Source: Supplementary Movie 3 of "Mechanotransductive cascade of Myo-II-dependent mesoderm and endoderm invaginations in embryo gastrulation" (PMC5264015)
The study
The authors apply controlled magnetic forces to cells inside living Drosophila embryos at gastrulation, to test what mechanical deformation does in the tissue. Liposomes filled with magnetic nanoparticles are injected into ventral cells, and the embryo is placed about 5 µm from a row of iron micro-magnets (10 µm cubes, 20 µm apart). An external field, 60 s on and 60 s off, magnetizes them.

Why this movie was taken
It tests the magnetic tool in an embryo injected with RNAi against snail and twist, two genes needed for mesoderm invagination. It is a zoomed ventral view of mesoderm cells near the micro-magnets. Green is Spider-GFP (Gilgamesh), marking cell membranes; red is rhodamine in the magnetic liposomes. In the related figure the micro-magnets appear as a shadowy object; the large dark area at left here may be one, but this is not labelled. Single panel, spinning disc, 100 frames over a stated 669 s (about 6.7 s per frame if even). No clock or scale bar is visible in the frames checked.

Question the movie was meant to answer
Do the outlines and apical areas of the cells change while the pulsed field is applied, and if so how, when and where?

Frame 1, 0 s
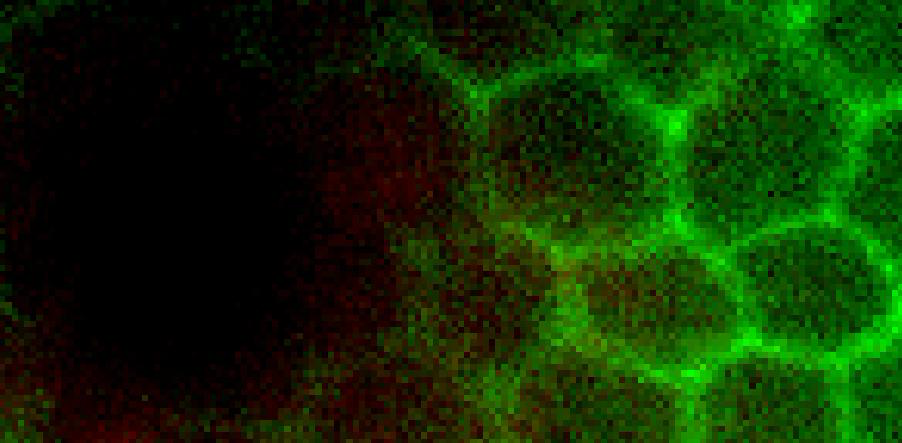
The ventral cells of this Drosophila embryo form a single-layered epithelium, each cell joined to its neighbours by adherens junctions that link their actomyosin cortices. Normally Twist and Snail specify these cells as mesoderm and drive Fog and T48 signalling through Rho, so that medial-apical myosin first pulses and then contracts the apices persistently, and the sheet folds inward. With both genes knocked down, work in mutants shows that this stabilised constriction, and so invagination, fails. The cells should still have a cortex and junctions, which makes the tissue a background where an imposed deformation can be told apart from the endogenous programme. The liposomes act as force handles: the magnetised iron should pull on cells that contain them, in 60 s pulses.

At the start the apices look broad and unconstricted. Spider-GFP outlines closed polygons, with brighter membrane signal where three cells meet, and there is no furrow. Rhodamine is strongest as a diffuse haze in the cells bordering the dark area, probably a micro-magnet, and weaker in cells farther away, so any pull should be greatest there. Membranes are faint in that zone, perhaps because the magnet shadows them, so outlines can be followed reliably only in the more distant cells. The field's phase is not shown.

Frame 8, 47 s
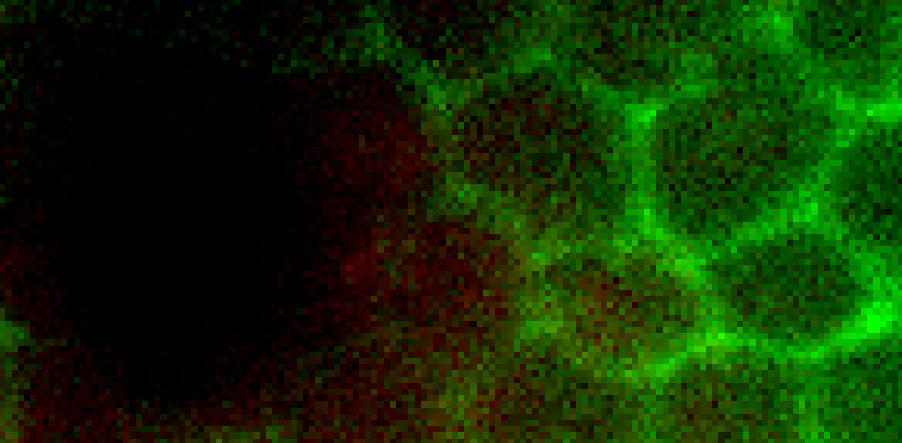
The epithelium is shifting toward the dark area as a connected sheet, and the shift is weakly graded. Junctions nearest the presumed magnet move by roughly a sixth of a cell width. Junctions two cells farther away move at the same time, but only about half to three-quarters as far. The farther of the two broad upper cells lengthens slightly along this axis while the nearer one hardly changes, every traceable cell keeps its neighbours, and no apex clearly constricts.

This is what a local pull on liposome-loaded cells could produce: adherens junctions would pass it to weakly loaded neighbours, while cortical and cytoplasmic viscosity would slow it. The lack of a sudden jump fits viscous creep. The rhodamine-rich cells stay against the dark area, where a small brighter patch appears from about 27 s, perhaps liposomes gathering there.

Magnetic pulling is still an inference. With the field phase unknown, embryo drift or tissue tilt could contribute much of the motion, because far junctions take part from the start and outlines also blur slightly. Pure drift alone would not give the remaining gradient; reversal with the field would be stronger evidence.

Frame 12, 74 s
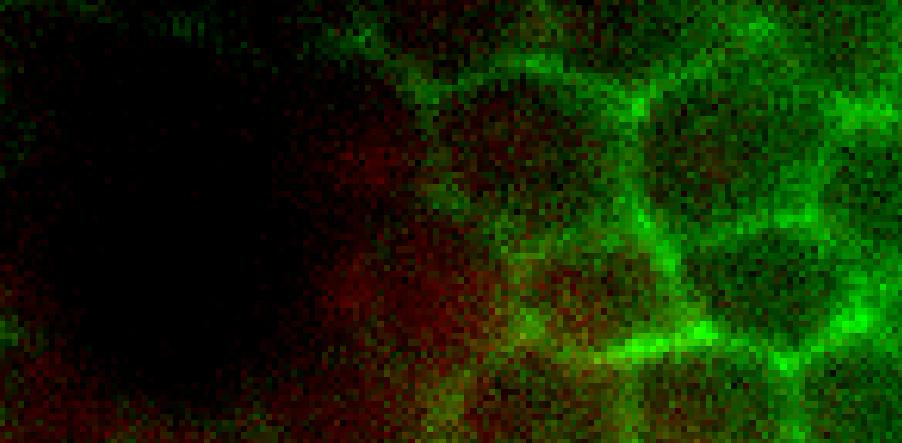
The ventral sheet keeps creeping toward the presumed magnet, mostly after about 61 s, but the distant cells of the lower row now keep pace. There the farther junctions travel about as far as those near the rhodamine-rich zone, roughly a tenth of a cell width, whereas the far junctions of the upper row lag. This could be strain spreading through adherens junctions, but the even movement in the lower row also fits shared drift, so the gradient alone cannot identify a pull.

The local change is in the rhodamine-containing cell of the lower row. Its lower membrane rises and straightens between about 54 and 68 s, so its outline shortens across the pulling axis and its apical area probably falls slightly, while its neighbour's lower corner sharpens outward. Cortical tension along that edge, imposed or from residual myosin pulses, could do this. The Spider-GFP signal turns crisper abruptly across the whole field at about 74 s, which is a refocus and not membrane gathering at that edge.

If pulsing ran throughout, the field has switched at least once, yet no recoil is visible. No contacts are exchanged and no furrow forms.

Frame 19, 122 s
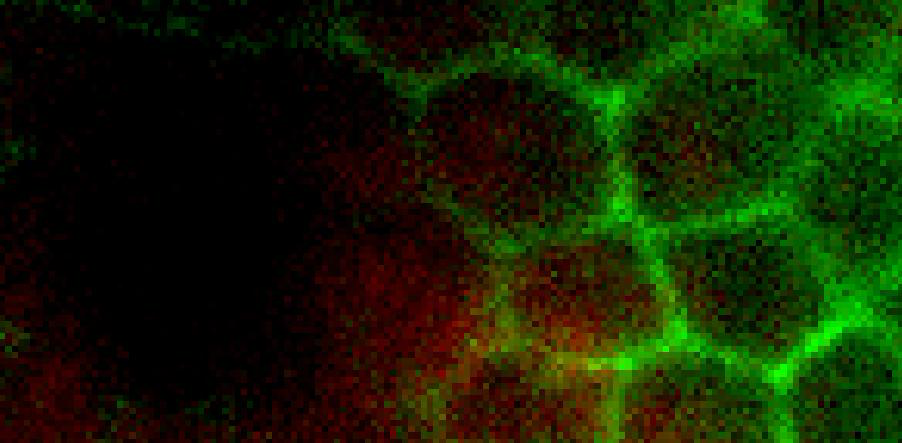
The upper cell bordering the presumed magnet is carried magnetward almost unchanged in size, while junctions farther along the upper row move more: the far corner of the next row travels about a fifth of a cell width, more than twice as far as the corner beside the magnet. The earlier gradient has therefore reversed there, as displacement is now larger away from the magnet. Delayed viscous catch-up through adherens junctions could explain this, as could shared drift or endogenous cortical tension; a simple recoil would send the near side back.

The rhodamine-poor cell in the lower row deepens, its upper and lower corners separating, and its apical area grows by nearly a tenth. Its rhodamine-containing neighbour deepens too and regains rather more, roughly a seventh, so both lower-row apices relax together. The contact that these two cells' upper corners share with the farther upper cell stays short, at the limit of what the blur resolves, and no neighbours exchange. The lower edge of the rhodamine-containing cell bows and dims again, so its earlier straightening was transient. Rhodamine strengthens near that edge rather than facing the magnet, so focus or intracellular flow seems likelier than magnetic gathering.

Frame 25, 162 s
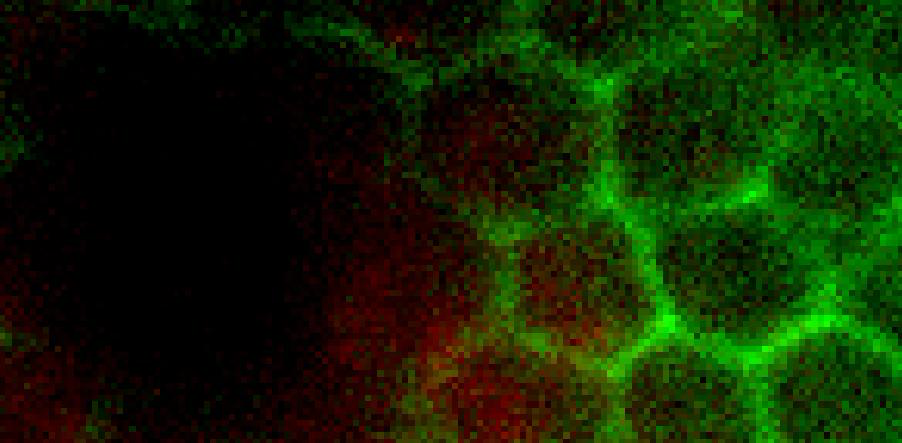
The ventral sheet keeps creeping toward the presumed magnet, and several cells are now squeezed along that axis rather than stretched. Junctions of the rhodamine-poor cell move by roughly a tenth of a cell width, while the near corners of the cells bordering the magnet barely move. The rhodamine-containing cell between them narrows by about a tenth and grows slightly taller, its lower corner sharpening, so its apical area changes little. The farther upper cell loses about a tenth of its outline. The rhodamine-poor cell is not compressed: it keeps its width and stays slightly larger than at the start, although its far membrane is blurring.

Near cells that resist while distant ones push in suggest compression from the surrounding tissue more than a pull spreading outward. Membrane on the magnet's opposite side hardly moves meanwhile, so shared drift of the whole field is a poor explanation here. If pulsing ran throughout, this creep has outlasted a full minute of field-off time without reversing, which weakens direct pulling as its sole cause. Rhodamine now strengthens in the cell below, so a focus or tilt change could contribute. All traceable neighbours stay in contact, and no furrow forms.

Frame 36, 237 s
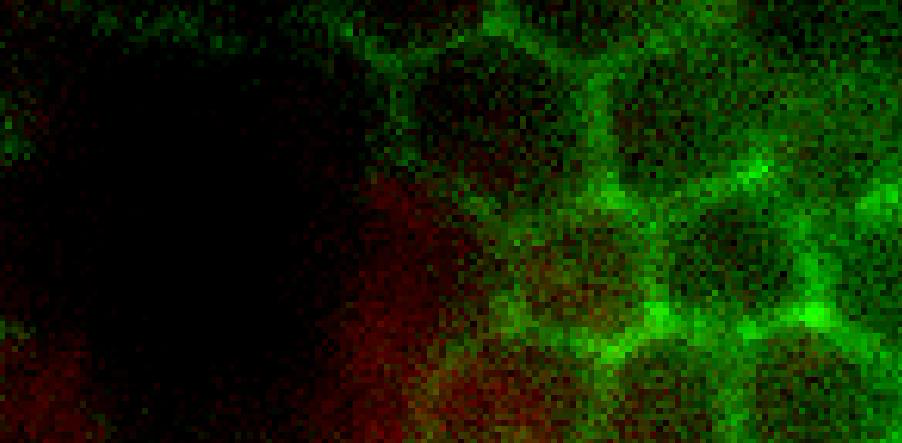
The sheet now slides mainly across the magnet axis, and its creep toward the presumed magnet slows to about a tenth of a cell width or less at the lower junctions. The upper cell bordering the magnet grows taller: its top corners rise gradually while its lower corner holds, so its contact with the next cell lengthens slightly and its apical area rises by somewhat under a tenth.

The two lower-row cells do the opposite. The rhodamine-poor cell's lower corner moves up and its V-shaped lower border flattens, mostly by 189 s, and its apical outline shrinks by about a tenth; the rhodamine-containing cell shrinks by a similar amount. The cells beneath do not measurably gain the space. The slanted contact between the two turns upright as its upper end moves away from the magnet, which lengthens the short contact above it. Straightening suggests more cortical tension along that border, or less pull from the contact below, perhaps from residual myosin.

Neighbouring cells changing oppositely argues against a uniform magnetic pull. Membrane on the magnet's opposite side still hardly follows the creep. Rhodamine fades in the upper cell and membranes blur late, so focal change remains possible. No furrow forms.

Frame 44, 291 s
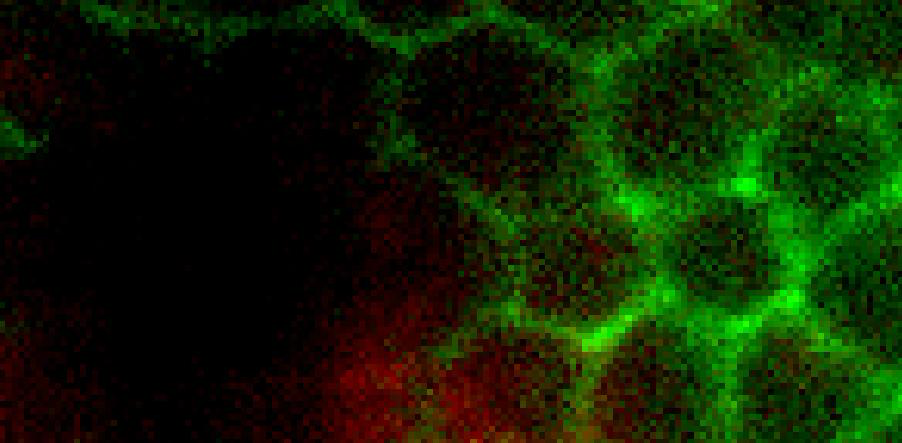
The rhodamine-poor cell now shrinks apically, its outline losing roughly a fifth of its area, and the short contact above it collapses. Most of the area loss comes between about 230 and 270 s and persists to 291 s. Its far border moves in toward the presumed magnet. From the opposite direction, the lower corner of the upper cell bordering the magnet advances by about an eighth of a cell width, so the cell is squeezed from both sides rather than carried. That advance closes the short contact between the rhodamine-containing cell and the farther upper cell until four cells appear to meet at one point. The upper cell gains a little under a tenth in area, and the slanted contact beneath the rhodamine-containing cell lengthens by about a third. The V-shaped lower border returns, so the flattening seen earlier was transient.

Opposing movements suggest local cortical contraction, probably residual myosin, or compression by neighbours, more than direct pulling on a weakly loaded cell. In snail mutants, indentation can restore apical myosin through Fog, but Fog signalling depends on Twist, so that relay should be weak here. Myosin is not imaged.

Outlines sharpen abruptly from about 284 s, a refocus that follows the narrowing and so cannot explain it. No completed neighbour exchange or furrow is visible.

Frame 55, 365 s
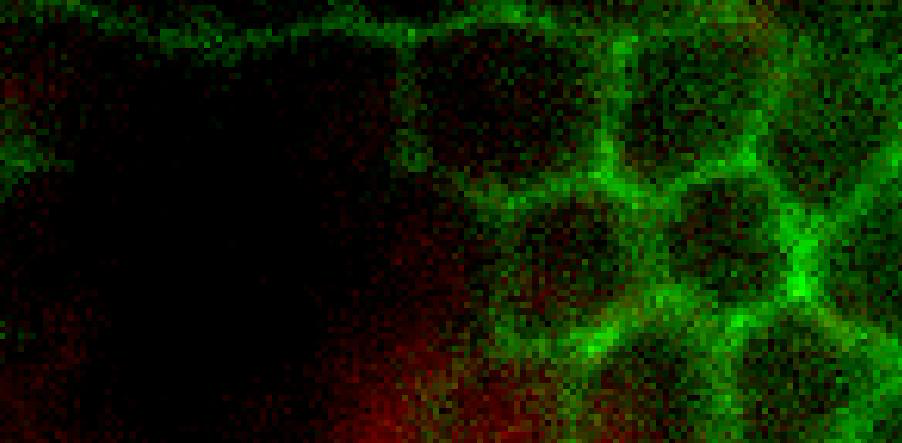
The constricted cells now relax. The rhodamine-poor cell re-expands, recovering much of its lost outline as its upper far corner rises between 324 and 338 s and again by 365 s, so its apical shrinkage was not locked in. The rhodamine-containing cell beside it also lengthens across the magnet axis and gains about a quarter in area: its upper border rises mainly in the last interval, and its near lower corner drops by 351 s. The cells above give up space. The upper cell bordering the magnet loses only a few per cent, its lower border flattening and its far border turning upright, but the farther upper cell loses more, roughly an eighth, as it narrows. The short contact that keeps the upper cell apart from the rhodamine-poor cell reopens, so the four-cell meeting point resolves back to the original neighbours.

Reversibility fits an elastic cortex without Twist-dependent stabilisation. Release of a magnetic load is possible, but the field phase is unknown. In other work, losing Snail largely abolishes myosin pulses, so my residual-myosin explanation was overstated; neighbour mechanics seem likelier. Rhodamine fades late, so focus or liposome movement may contribute. No furrow forms.

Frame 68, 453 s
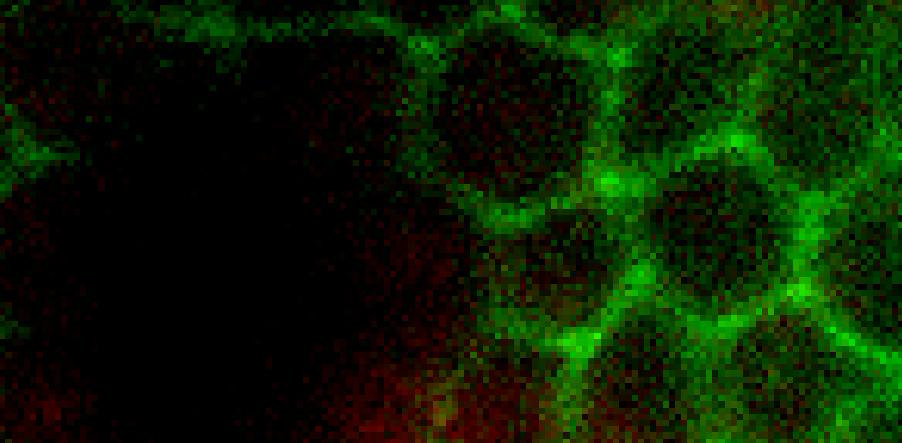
The rhodamine-poor cell keeps expanding, well past the partial recovery I described at 365 s, while its neighbours give up space. Its outline gains roughly a third in area: the border rounds out by 392 s, the upper corner climbs until about 439 s before slipping back slightly, and the lower corner nearest the presumed magnet moves magnetward, mostly by 426 s. That whole border pushes into the rhodamine-containing cell, which loses about a sixth of its area while their shared contact keeps its length. Above, the farther upper cell narrows by about a tenth as the rhodamine-poor cell bulges into it, and the upper cell bordering the magnet loses about a twentieth.

Area passing between joined neighbours fits a mechanically coupled sheet in which weaker apical tension in one cell, or stronger tension around it, is shared through adherens junctions. If pulsing ran throughout, the field switched at least once, yet expansion shows no clear on-off step. A refocus near 375 s makes membranes crisper and may exaggerate the gain, but expansion runs smoothly before and after it. The short contact above shrinks again to an unresolved point, undoing its lengthening, without a visible exchange. There is still no furrow.

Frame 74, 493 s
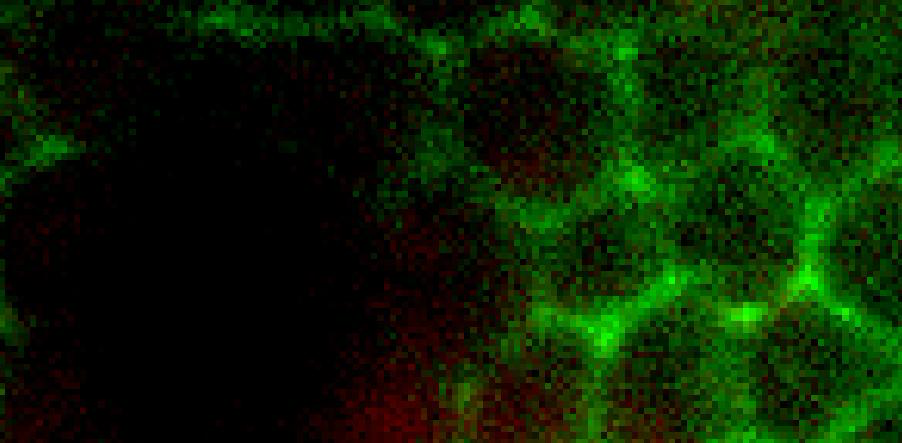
The ventral sheet reverses direction: junctions near the presumed magnet now move away from it, while the rhodamine-poor cell's far border lags, so that cell is squeezed. Its near lower corner shifts by about a sixth of a cell width, starting at about 459 s and running fairly steadily to 493 s, while its far border moves much less. Its outline loses about a sixth of its area and its lower half narrows by about a tenth, undoing part of the expansion I described at 453 s. The rhodamine-containing cell is carried along and also loses about a sixth of its area, and the slanted contact beneath it tilts toward the magnet axis.

A graded retreat is what relaxation of a magnetic load could produce, with adherens junctions transmitting the displacement. However, a simple elastic recoil should be fastest at first and then decay, whereas this motion does not slow over the interval. Membrane on the magnet's opposite side shifts the same way, so shared drift probably contributes. Rhodamine fades from the carried cell and membranes blur, so focus may exaggerate the narrowing. Traceable contacts persist, without a furrow.

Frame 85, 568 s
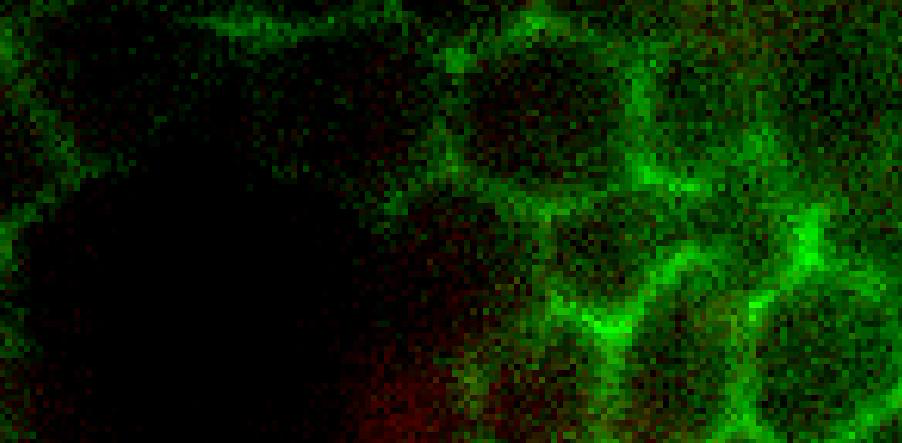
The rhodamine-poor cell loses apical area again, now mainly across the magnet axis. Its lower near corner rises early, holds, then climbs again after 554 s, while its far lower corner rises only after about 541 s; its top stays nearly fixed. Its far contact shortens by roughly a third as Spider-GFP brightens there, and the cells beneath expand into the space. The short contact at its upper near corner lengthens along the magnet axis, without a clearly resolved neighbour exchange.

Asymmetric, two-step shrinkage suggests uneven junctional tension or crowding from below, shared through adherens junctions, more than a uniform pull. This cell shrank by 291 s, expanded by 453 s and shrinks again, a swing much slower than the 120 s field cycle, so simple elastic following of the pulses looks unlikely. Late haze in its interior means focus may exaggerate the loss.

Junctions near the presumed magnet still shift slightly away, as does membrane on its opposite side, supporting shared drift. No furrow forms.

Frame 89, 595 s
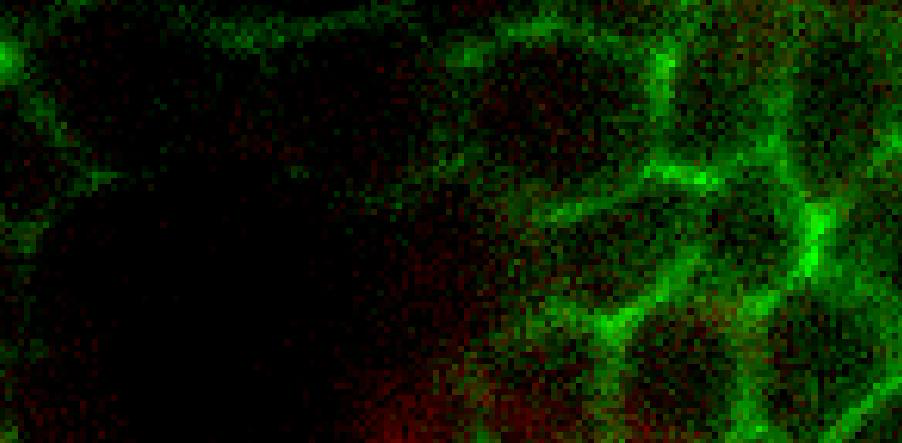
The sheet continues its slow retreat from the presumed magnet, and the rhodamine-poor cell stops shrinking. Its upper border and far contact move away by less than a tenth of a cell width, while the far contact lengthens slightly, undoing part of the shortening I described at 568 s. The upper cell's far border moves more, mostly by 588 s, and its top leads, so the border tilts and the cell probably widens a little. Membrane on the magnet's opposite side moves the same way, again favouring shared drift over release of a local pull.

Spider-GFP sharpens around the rhodamine-poor cell's upper border from 581 s but fades along cell borders nearer the magnet. This probably reflects tissue tilt or focus, so the earlier area loss may have been overstated. Its short contact with the rhodamine-containing cell is no longer resolved, and I cannot tell whether the junction shortened or left the focal plane. No apical constriction or furrow appears.

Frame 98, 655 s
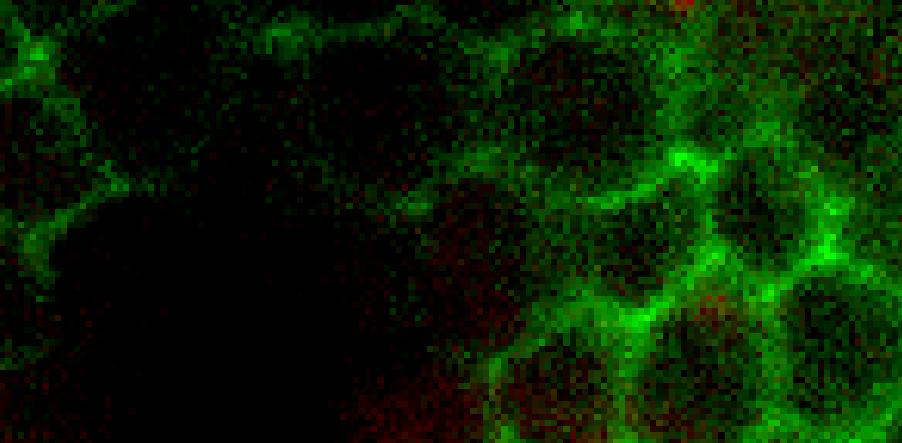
The ventral sheet's retreat from the presumed magnet resumes, carrying most cells more than reshaping them. Near junctions mostly hold until about 622 s, then move by roughly a fifth of the rhodamine-poor cell's width. Far junctions move about half as far or less, while membrane on the magnet's opposite side travels the same way by at least as much as the near junctions. That supports shared drift or tissue movement over release of a local pull, although a small relaxation could hide within it.

The rhodamine-poor cell keeps nearly the same apical outline, losing at most a tenth. The clearest reshaping is above it, where the farther upper cell narrows by nearly a fifth between its neighbours. The rhodamine-poor cell's contact with the rhodamine-containing neighbour becomes traceable again from about 622 s, so the contact I could not resolve at 595 s had probably left focus rather than collapsed. The slanted contact below shortens slightly as its near corner moves fastest, suggesting mild compression.

Spider-GFP now outlines more cells beside the magnet, again probably reflecting focus. The sheet remains a coupled epithelium without resolved neighbour exchange or furrow, and its slow outline changes cannot be matched to field pulses here.

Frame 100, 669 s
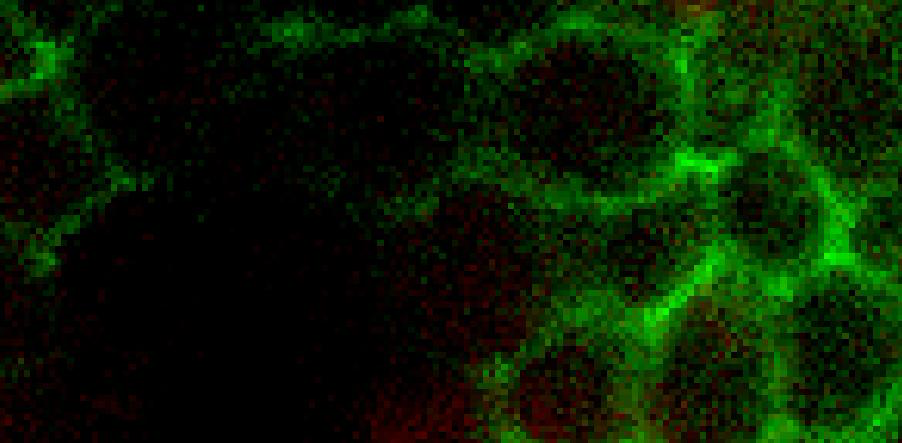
The ventral sheet makes one last small shift away from the presumed magnet, with little reshaping. The corners of the rhodamine-poor cell move by about a twentieth of its width, and membrane on the magnet's opposite side shifts at least as far the same way, so shared drift remains the likeliest cause. The slanted contact beneath the rhodamine-containing cell looks straighter, which could mean more junctional tension. However, Spider-GFP also sharpens around the upper cell while the upright contact with the rhodamine-poor cell fades again, and the rhodamine patch in the cell below disperses. Together these suggest a focus or tilt change.

Over the movie, apical outlines do change, slowly and only partly reversibly. The rhodamine-poor cell swings most and ends about a quarter smaller than it began, and the farther upper cell ends clearly narrower. Neighbours appear to trade area through their junctions, without resolved exchange or furrow. That fits tissue lacking Snail and Twist. A magnetic contribution remains possible, but cannot be separated from tissue movement and focus without the field timing.

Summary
In this embryo with snail and twist knocked down, the ventral epithelium is a mechanically coupled sheet: adherens junctions link cortices, so when one cell's outline changes, its neighbours adjust. The sheet moved toward the presumed micro-magnet by about half a cell width, quickly until about 122 s and then more slowly to about 264 s. Local reshaping then dominated, before the sheet retreated from about 459 s to the end. Membrane on the magnet's opposite side stayed nearly still from about 108 to 324 s while the sheet still approached, so that approach was not simply whole-field drift. Late in the movie both sides moved the same way, so shared drift probably contributed to the retreat.

The rhodamine-poor cell swung most. Its outline grew by about a sixth up to 162 s, shrank by 291 s, re-expanded to about a third above its starting area by 453 s, and shrank again by 568 s, ending about a quarter smaller than it began. The farther upper cell lost over 40% of its width, mostly after 291 s, though it partly left the field and focus changed. The upper cell bordering the magnet ended with its starting area.

No furrow or resolved neighbour exchange appeared. Absence of a furrow fits known loss of Twist- and Snail-dependent apical constriction, but the movie does not test that cause.

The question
The movie answers this partly. Apical outlines do change, most in the rhodamine-poor cell, more weakly in its rhodamine-containing neighbour, and as progressive narrowing in the farther upper cell. Changes are spread over tens of seconds to minutes, with swings of roughly 200 to 300 s.

It does not show that the field caused them. Area traces of the upper and rhodamine-poor cells contain no 120 s component; one of about 5% of cell area would have been detected. A weak one near 3% in the rhodamine-containing cell does not keep its phase between cycles. In the same study's sna twi RNAi movie without magnetic stimulation, cells also change: area swings have a median of about 17% and reach 38%, with final areas 69 to 108% of the start. The rhodamine-poor cell's swing, about 54%, exceeds that range, but its net loss does not, and the other two measured cells fall inside it. This is one cell and one control embryo. The largest swing is in a weakly labelled cell, while membranes closest to the magnet are too faint to measure, and the focus was reset at about 74, 284, 375 and 581 s. Field timing and more embryos are needed.

In related work, pulsed magnetic force restored constriction and invagination in snail-mutant embryos [PMC7043108]. The sustained constriction and furrow expected from such a rescue are not seen here.

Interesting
First, the rhodamine-poor cell swings beyond the unstimulated range. This could be crowding by neighbours, imposed load passed through junctions, or residual contractility from incomplete knockdown; in twist RNAi embryos myosin pulses still occur but their constrictions tend to relax [PMC4445457]. I am fairly sure of the swing and unsure of the cause. Myosin imaging with z-stacks, knockdown measurements and a field-off control would test it.

Second, the short contact between the rhodamine-containing cell and the farther upper cell, which keeps the upper cell and the rhodamine-poor cell apart, shrinks to an unresolved four-cell point at about 291 and 453 s and reopens both times between the same pair. Junctions may resist rearrangement even as cells trade area. My confidence is moderate, because blur could hide a brief exchange. E-cadherin imaging and laser ablation would test junction stability and tension.

Third, while the sheet crept in and the opposite-side membrane held still, the tissue span hidden by the magnet narrowed. Magnetic attraction of the loaded cells, contraction there, or tissue tilt would all do this. Imaging from the side, with the field switched off for several minutes, would separate them.

